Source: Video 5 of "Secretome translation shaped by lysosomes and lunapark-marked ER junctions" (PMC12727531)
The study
The authors follow single mRNA molecules in living cultured human U-2 OS cells and ask where and when mRNAs encoding secretory and membrane proteins are translated on the endoplasmic reticulum (ER).

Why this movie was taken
The cells carry a doxycycline-inducible reporter mRNA, cytERM-SunTag, encoding an ER-targeting transmembrane segment followed by SunTag repeats that face the cytosol. The mRNA also has MS2 loops, bound by MCP-HaloTag carrying a dye (magenta, the mRNA). An antibody fragment fused to sfGFP (scFv-sfGFP, green) binds SunTag peptide as it is made, so green together with magenta is read as an mRNA being translated. This clip was chosen as a SunTag-negative example: an mRNA spot without matching green signal. Other clips show SunTag-positive mRNA and puromycin treatment. No drug is stated for this one. The ER itself is not shown. Single merged panel, 35 frames; the printed clock runs from 0.0 to 6.8 s, about 0.2 s per frame. Scale bar 1 µm.

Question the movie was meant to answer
How does a reporter mRNA without SunTag signal behave over a few seconds?

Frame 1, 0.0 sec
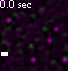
Single reporter mRNAs lie in the cytoplasm of a U-2 OS cell, most of them showing no sign of nascent protein. Each carries MS2 loops coated with MCP-HaloTag, so one molecule appears as a compact, diffraction-limited spot. When a ribosome translates cytERM-SunTag, the transmembrane segment emerges first. In other work, such segments are recognised by signal recognition particle, which brings the ribosome and its mRNA to the ER translocon. SunTag repeats then emerge on the cytosolic side and bind scFv-sfGFP, so several ribosomes on one mRNA should build a bright scFv spot that stays with it, tethered to the membrane through the nascent chains.

Five bright mRNAs are visible here, and four have no matching scFv signal, which fits mRNAs that are not being translated. They could also carry ribosomes that have not yet made enough SunTag to detect. The fifth, at the edge of the field, partly overlaps scFv signal; one frame cannot separate translation from chance proximity. The fainter scFv puncta without mRNA are probably finished, released SunTag proteins, many perhaps anchored in the unlabelled ER.

The test is mobility: without nascent chains as tethers, an mRNA should diffuse freely unless something else holds it.

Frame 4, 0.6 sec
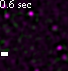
Most SunTag-negative mRNAs behave as molecules free to move through the cytoplasm. Three isolated ones in the cell interior are gone 0.2 s later. At 0.4 s compact spots are back, two within about 0.3 µm of the old places and one about 1.1 µm away, and by 0.6 s a bright mRNA appears where none lay nearby. Degradation and synthesis cannot work that fast, so diffusion into and out of the thin focal plane is likely, though individual identities cannot be followed reliably.

Two bright mRNAs differ, remaining in every frame. The one at the field edge ends about 0.35 µm from its start and keeps scFv signal beside it, which favours translation or a shared membrane anchor over pure chance, though the signals stay offset. The other, below the clock, ends about 0.7 µm away after steps of 0.2 to 0.6 µm, with no scFv spot clearly coincident. It may carry ribosomes with too little SunTag exposed to detect, be held by another contact, or simply have diffused little so far. A dim MCP signal above the scale bar also stays put, and another MCP spot persists partly behind the clock.

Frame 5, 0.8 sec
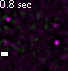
SunTag-negative mRNAs keep moving independently of the scFv signals around them, as expected if no nascent chains join the two. The brightest mRNA left at 0.8 s has probably stepped about 0.8 µm in 0.2 s, and the scFv signal beside it at 0.6 s did not come along. A dimmer neighbour moved only about 0.3 µm, yet it too lost the faint scFv signal it had been touching. Labelled chains still being made should travel with their mRNA, so these contacts were probably chance passes, although such weak signal could also have fluctuated below detection.

Another bright mRNA, well inside the field, vanished within the same 0.2 s, most likely by diffusing out of focus. Steps this unequal do not require different states, because random diffusion gives both short and long ones. Links between frames are nearest-neighbour guesses, so a short step alone is not evidence of tethering.

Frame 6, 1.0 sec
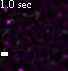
SunTag-negative mRNAs continue to exchange through the focal plane, as expected for molecules that nascent chains do not hold on the ER. The brightest mRNA at 0.8 s, which had no scFv signal, is gone 0.2 s later. No comparably bright spot lies nearby, so it probably diffused out of focus, although dye bleaching could look the same. A bright mRNA has meanwhile appeared at the lower border, probably by drifting in. The dimmer mRNA above the lost one would need a step of about 1.6 µm to be the spot now farther up, unusually long compared with earlier steps, so these may be different molecules.

The bright mRNA on the opposite side of the field moved only about 0.3 µm. One neighbouring scFv signal disappeared, and the other stays more than half a micrometre away without following its step. This favours proximity over translation. Its short step may simply be chance, or another cytoplasmic contact may be slowing it.

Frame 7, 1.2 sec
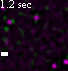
SunTag-negative mRNAs keep turning over in the focal plane, while one mRNA well inside the field now looks confined. Two mRNAs bright at 1.0 s, one at the lower border and one far across the field, are gone at 1.2 s, and others have appeared, including a bright one in the lower part without matching scFv. The mRNA at the side border probably stepped about 0.8 µm and brightened, as it would on moving into better focus.

The confined mRNA shifted only about 0.15 µm, and its scFv neighbour is still there, now slightly under half a micrometre away. That weakens my earlier preference for chance proximity: both may be held near the same membrane, though the offset still argues against SunTag being made on this mRNA.

Another mRNA has arrived in the upper middle, against scFv signal that was already there at 1.0 s. It probably passed over or under existing protein, but a translating mRNA moving into focus remains possible until we see whether they travel together.

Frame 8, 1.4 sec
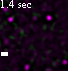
SunTag-negative mRNAs keep mixing through the cytoplasm, while the mRNA I called confined is wandering locally. It moved about 0.4 µm in 0.2 s, so it is not fixed, yet it lies only about 0.25 µm from where it was at 0.0 s. Slow diffusion or a loose local restraint would both do this. The scFv neighbour that was beside it is no longer there as a compact spot, leaving only fainter signal nearby, so nascent chains joining the two are unlikely.

The mRNA in the upper middle has two possible fates. It may have stayed within about 0.2 µm and dimmed as it left focus, while a new, very bright mRNA without scFv arrived to its right, or it may itself have jumped about 1.8 µm. The first needs less exceptional motion. The scFv patch above it persists, offset by about half a micrometre, so translation there remains unsupported.

The mRNA at the side border shifted only about 0.15 µm after its earlier long step, if it is the same molecule. Such switching fits random diffusion or brief cytoplasmic contacts, without requiring nascent-chain tethering.

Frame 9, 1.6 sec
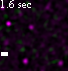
Several SunTag-negative mRNAs can be linked across this interval, and they moved as untethered particles would. The local wanderer probably moved about 0.65 µm in 0.2 s, the mRNA near the lower border about 0.9 µm and the one at the side border about 0.65 µm. If those links are right, they imply diffusion of very roughly 0.7 µm²/s. That is somewhat faster than the mobile state of β-actin mRNA in fibroblasts, about 0.4 µm²/s (PMC4764586). Three links from one interval make this only a rough guide, and the wanderer still lies within about half a micrometre of where it began.

The very bright mRNA that arrived at 1.4 s has no comparable successor nearby. It probably left focus, though a dim, elongated signal about 1.5 µm away could be the same molecule. The compact mRNA now in the interior is either the dim one after a step of about 1.4 µm, or a new arrival. It left the scFv patch behind or never touched it.

The side-border mRNA now abuts an elongated scFv signal, but their centres are still about 0.8 µm apart, so translation is not supported.

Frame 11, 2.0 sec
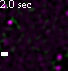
SunTag-negative mRNAs differ in how fast they move, even though none shows nascent protein. The wandering mRNA below the clock made two short steps, about 0.2 and 0.3 µm. Over its last six steps it averages nearer 0.2 µm²/s, so my 0.7 from one interval was too high for it. Chance, crowding or a weak contact could explain the slowness, as could ribosomes with too little SunTag exposed. The scFv signals touching it changed sides instead of travelling with it. The streak beside it at 2.0 s resembles part of a curve scFv traced at 0.2 s, as if anchored protein kept returning along one ER tubule.

The interior and lower-border mRNAs are gone, probably out of focus. Another mRNA joined the side-border one by 1.8 s; if nearest neighbours are correctly linked, each then moved about 1 µm in 0.2 s. The scFv patch between them stayed roughly in place and faded, so it belongs to neither, probably being released, membrane-anchored protein.

A dim, broad MCP signal stayed within about 0.1 µm, possibly a held mRNA slightly out of focus.

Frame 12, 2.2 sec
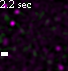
SunTag-negative mRNAs again show unequal mobility, with one long step beside several short ones. If nearest neighbours are linked correctly, the upper mRNA of the side-border pair moved about 1.2 µm in 0.2 s and its partner only about 0.35 µm. The scFv signal near them did not accompany either, as expected for mRNAs without labelled nascent chains.

The slow interior mRNA moved about 0.4 µm, toward where an scFv streak had lain. The streak faded and remains roughly 0.7 µm away, while another scFv patch now lies on the opposite side. That gap is too large for nascent chains on a compact mRNA, so these are probably separate SunTag proteins passing nearby.

Another mRNA has appeared above it, probably entering focus, while the one at the far border disappeared. The dim MCP signal brightened slightly but stayed within about 0.1 µm, strengthening the case for a held mRNA. Its scFv neighbour is clearly offset, so translation is not shown to be what holds it.

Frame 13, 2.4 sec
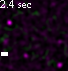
SunTag-negative mRNAs keep moving without the scFv-labelled protein around them. The slow interior mRNA moved about 0.4 µm again, in a different direction. The scFv patch above it disappeared, and the arc now below it lies nearly 0.9 µm away. This changing neighbourhood is hard to reconcile with labelled nascent chains on this mRNA, though chains too short to detect remain possible. The scFv streaks may be finished proteins moving along ER tubules, but the ER is not labelled.

In the side-border pair, the upper mRNA probably moved about 0.9 µm and dimmed, as if leaving focus, while its partner moved about 0.35 µm. The upper one has now made two longer steps in a row, too few to establish a faster state.

The mRNA above the slow one is gone, and another has appeared in the lower interior, probably through focal-plane exchange. The dim MCP signal again moved less than 0.1 µm. Its scFv neighbour is slightly closer, about half a micrometre away, still not evidence of translation.

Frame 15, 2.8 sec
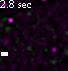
SunTag-negative mRNAs still move independently of labelled protein, and the slow interior mRNA now shows it clearly. It barely moved for 0.2 s, then shifted about 0.3 µm away from the scFv patch below it. That patch brightened when their edges met, but stayed within about 0.2 µm of its place, as membrane-anchored protein might. Another scFv patch then appeared on the opposite flank, about 0.8 µm away.

The dim MCP signal faded but again moved less than 0.1 µm, while its scFv neighbour shifted away and then vanished. Labelled nascent chains are therefore an unlikely tether; another cytoplasmic contact could hold this mRNA.

In the side-border pair, both mRNAs first moved only about 0.2 µm, so the upper one's long steps were not a lasting fast state. Only one compact mRNA remains there: probably the upper one after a step of about 1.4 µm, or a newcomer. The lower-interior mRNA moved about 0.9 µm, then vanished, probably out of focus.

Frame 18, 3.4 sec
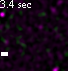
The once slow interior mRNA covers ground quickly without any labelled protein firmly attached. It moved about 0.35, 0.8 and 0.35 µm in successive 0.2 s intervals, nearly in line, for about 1.4 µm net. That could be motor transport or flow, but three steps are too few to exclude diffusion. scFv signal lay 0.5 to 0.75 µm away and moved with different steps, so a separate membrane-anchored protein is likelier than nascent chains.

The dim MCP signal again stayed within about 0.1 µm, and by 3.4 s an scFv streak overlaps its edge. The mRNA was already held while its scFv neighbours came and went, so translation is still not shown to hold it, though ER nearby is plausible. Farther inside, the scFv pattern returns to places it occupied before: a long streak at 3.2 s largely follows the curve seen in part at 0.2 and 2.0 s. A lasting track explains this better than chance alignment, and an ER tubule carrying released cytERM-SunTag is the likeliest one, though the ER is unlabelled.

The side-border mRNA is lost, or made a roughly 1 µm step and dimmed by 3.0 s. The bright mRNA now at the lower border probably brightened while coming into focus.

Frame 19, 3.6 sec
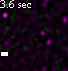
SunTag-negative mRNAs continue to move without lasting labelled partners, and the fast mRNA near the field edge no longer looks directed. It shifted about 0.4 µm inward, which cannot continue the earlier straight run if the links are right, so random diffusion is now likelier than motor transport. A weak scFv signal now lies only about 0.3 µm from its centre. This could be the signal that touched it at 3.4 s after a similar-sized move, or different protein; a little nascent SunTag cannot be excluded from one interval. The nearest clear, separate scFv signal is about 1 µm away.

Other mRNAs have brightened in the interior, probably by entering focus. One may be the dim mRNA there after a step of about 0.9 µm; the scFv signal near it moved much less, so they were not firmly joined. A second, below it, has no clear predecessor or matching scFv. The lower-border mRNA left focus, or made a step of about 1.5 µm and dimmed.

The dim MCP signal stayed within about 0.2 µm while most of the overlapping scFv streak disappeared, again making labelled nascent chains an unlikely tether. The branched scFv signal broke into separate puncta. That does not rule out an ER tubule, because sparse protein would mark only parts of one in any frame.

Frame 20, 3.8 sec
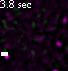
SunTag-negative mRNAs keep moving freely and unequally, without the labelled protein they pass. Of the two interior mRNAs, the lower probably moved about 1.3 µm in 0.2 s, a long step but possible for an untethered particle, and no scFv signal went with it. The upper probably moved about 1 µm and dimmed, as if leaving focus. It now lies about half a micrometre from an scFv patch that has hardly shifted since 3.6 s, so it arrived beside existing protein rather than carrying it along.

An mRNA at the side border moved only about 0.1 µm with no scFv nearby, so a short step does not require labelled nascent chains.

The once-fast mRNA is gone or reduced to a faint signal about 0.4 µm away, probably out of focus. A bright mRNA without clearly matching scFv has appeared by the scale bar, probably from another plane. The dim MCP signal above it, if still the same molecule, moved about 0.4 µm, which weakens my view that it was firmly held.

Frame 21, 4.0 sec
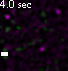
SunTag-negative mRNAs are again redistributing quickly, as expected without nascent chains to hold them, but the mRNA below the clock has stayed in its area. It is probably the faint signal of 3.8 s, about 0.3 µm away, back in focus. If so, the once-fast mRNA never escaped: it has drifted back to within about 0.6 µm of where it started. Weak scFv lies about half a micrometre from it, too offset to support translation.

The side-border mRNA, which had barely moved in the previous interval, probably stepped about 1.6 µm in 0.2 s with no scFv signal accompanying it. So its earlier stillness was no sign of lasting tethering, unless a different molecule replaced it. A step that long would be rare at my rough 0.7 µm²/s, so diffusion may be faster or the link wrong.

The compact interior mRNA could be the dim upper one brought into focus after a step of about 1.5 µm, or the bright lower one after about 2.4 µm; the shorter link is likelier. Weak scFv signal lies about half a micrometre away.

The mRNA by the scale bar and another at the lower border are gone, probably from focal exchange. The dim MCP signal moved about 0.3 µm, further weakening the idea that it is firmly held.

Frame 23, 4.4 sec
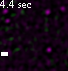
SunTag-negative mRNAs can be followed better here than in most intervals, and they mix short and long steps as freely diffusing particles would. The lower interior mRNA shifted only about 0.15 µm, then about 0.9 µm, leaving behind the weak scFv signal beside it at 4.0 s. The mRNA below the clock slowed from about 0.4 to 0.2 µm per 0.2 s, bringing it within about 0.25 µm of where it lay at 0.0 s. An scFv patch brightened against its flank at 4.2 s, but then moved the opposite way, so the two were not joined. If it is one molecule, this mRNA has wandered for over 4 s without leaving a region about 2 µm across.

Near the upper border, one mRNA made two steps of about 0.8 µm. Another brightened, probably moving into focus, and reached where an scFv arc had lain, but that arc had broken into puncta and none coincides with it. Together these links suggest roughly 0.5 µm²/s, though nearest-neighbour linking biases it low.

A further mRNA appeared beneath the clock. It may come from another plane, or be the MCP spot that has been partly hidden behind the clock for much of the clip. The dim MCP signal shifted and faded, so it no longer supports a held mRNA.

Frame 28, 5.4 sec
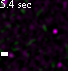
The mRNA below the clock paused for about 0.4 s against scFv signal, which suggests brief contact with the ER more than translation. It probably moved about 0.7 and 0.8 µm in successive 0.2 s intervals, brightened at 4.8 s, then shifted only about 0.1 µm twice. Weak scFv lay about 0.2, 0.5 and 0.2 µm from its centre during the pause. The spot where it stopped lies on a curve that scFv signal has retraced since the start, probably an ER tubule holding released protein. A little nascent SunTag cannot be excluded, and chance passes fit as well. By 5.4 s the mRNA was gone, probably out of focus.

At 5.0 s, a dim MCP spot and one of the brightest scFv signals of that frame had the same centre in the interior, the closest match so far. At 5.2 s the scFv signal was still there as part of an arc but the mRNA was not, and the bright mRNA about 0.7 µm away at 5.4 s carries no scFv. Chance overlap is therefore somewhat likelier than translation, but one frame cannot settle it.

Other mRNAs still moved freely. The lower interior one moved about 1 µm before disappearing, the two upper ones vanished by 4.8 s, and a newcomer near the lower border moved about 0.9 µm without overlapping scFv.

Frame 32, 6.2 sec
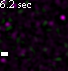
A SunTag-negative mRNA in the interior paused briefly, then probably moved off without labelled protein. It shifted less than 0.1 µm, then about 0.2 µm. Two such steps in a row are uncommon at 0.5 µm²/s, so a brief cytoplasmic or ER contact is plausible, more so after the similar pause below the clock. Weak scFv puncta touched it on changing flanks, which argues against nascent chains as the tether. By 6.0 s two mRNAs lay nearby, and it could be either, after a step of about 0.9 or 1.6 µm. The brighter then moved about 0.9 µm and the dimmer 0.3 µm, neither with coincident scFv.

Below the clock an mRNA came back into view at 6.0 s, about 0.2 µm from where the paused one was lost after 5.2 s. The same molecule returning to focus is the simplest reading, though another could have taken its place. It then moved about 1 µm to lie among scFv patches; the patch below it was already nearby, so this looks like a chance approach.

In the lower interior, a dim, broad MCP signal stayed within about 0.4 µm, with scFv 0.4 to 0.8 µm away throughout. It may be an mRNA held near ER, but the offset leaves translation unproven.

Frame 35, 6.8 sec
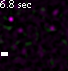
SunTag-negative mRNAs end the clip without carrying labelled protein, and one is still almost where it began. The mRNA beneath the clock slowed, stepping about 0.5, 0.3 and 0.2 µm, while the scFv touching it changed flanks and then separated. At 6.8 s it lies about 0.35 µm from the place held by the mRNA of 0.0 s. It is probably the same molecule, kept local by slow diffusion, crowding or weak membrane contact, since no scFv stayed with it.

In the interior, the dimmer mRNA probably brightened into focus and then took three steps of about 0.9 to 1.1 µm. At 6.6 s it reached an scFv arc already present at 6.4 s, and by 6.8 s it lay farther along a similar arc. This curve recurs where scFv lay at 5.2 s, so the mRNA may have run briefly beside an ER tubule. It arrived at existing protein, so translation is not supported. Its brighter neighbour left focus, unless it jumped further. Another interior mRNA appeared at 6.8 s, probably from another plane.

The dim lower-interior signal was missing at 6.4 s but back within about 0.5 µm of its place afterwards, so a held mRNA drifting through focus remains possible. Over the clip, no mRNA kept a coincident scFv spot; brief ER contacts remain possible.

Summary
In U-2 OS cells, translating cytERM-SunTag should anchor its mRNA to the ER: the transmembrane segment inserts into the membrane while cytosolic SunTag repeats collect scFv. Most mRNAs here carried MCP signal without coincident scFv, as expected if no SunTag was being made, though chains too short to detect cannot be excluded. They overlapped scFv no more often than when the two signals were compared at different times. Most moved unevenly, from about 0.1 to over 1 µm per 0.2 s, and soon left the focal plane. The better links suggest roughly 0.5 µm²/s.

One mRNA below the clock behaved differently. Probably one molecule, it was visible in 32 of 35 frames, within 1 µm of the same place in 31, and ended about 0.35 µm from its start. Its steps imply about 0.2 to 0.3 µm²/s. It ran about 1.4 µm by 3.4 s, came back by 4.0 s and paused at 4.8–5.2 s. scFv neighbours came and went without staying on it.

Averaged over the clip, the scFv puncta, streaks and arcs outline a network of curved tubules, similar in the first and second halves. Released, membrane-anchored protein in ER tubules is the likely source.

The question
The movie answers this partly. SunTag-negative mRNAs do not carry scFv signal along. Most move quickly and stay in focus briefly, but at least one stays local for seconds while still stepping about 0.4 µm per 0.2 s. It is not fixed in place: its mean square displacement over 1 s was about 0.3 µm² in the first 3 s. In the study's SunTag-positive clip, an mRNA with scFv in 33 of 34 frames stayed within about 0.15 µm for 33 s. The clearest evidence here is at 2.4–2.8 s, when the slow mRNA moves while the scFv patch stays, and at 4.0–4.4 s, when several can be linked.

Identities are often uncertain and the ER is unlabelled. Comparing one example of each kind, imaged at different intervals, cannot show that translation causes tethering, or exclude brief ER contact.

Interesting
1. An mRNA without SunTag signal stays in one neighbourhood for nearly 7 s, between scFv-marked tubules. Slow diffusion alone may suffice: at 0.2 µm²/s, simulated random walks stay as local as its first 3 s about 15% of the time, but at 0.5 µm²/s under 1%. A cytoplasmic pocket between membranes or weak ER contact is also possible. Confidence is moderate for local behaviour, low for its cause, since this mRNA was picked because it stayed. Longer three-dimensional tracking with an ER label would test it.

2. Released scFv-labelled protein retraces the same curves for seconds (0.2, 2.0 and 3.2 s; 5.2 and 6.4–6.8 s). In the study's SunTag-Sec61β clip, ER-anchored SunTag protein fills a similar tubular network. Confidence is moderate to high for ER tubules; ER co-imaging, or SunTag protein lacking the transmembrane segment, would test it.

3. SunTag-negative mRNAs may touch these tubules briefly. One paused on such a curve at 4.8–5.2 s, and another's last three positions, 6.4–6.8 s, follow one. Confidence is low, because across the clip mRNAs were not clearly enriched there and the pause at 5.4–5.8 s lay off the brightest tubules. Faster imaging with an ER marker, with and without puromycin, would test whether contact needs ribosomes.

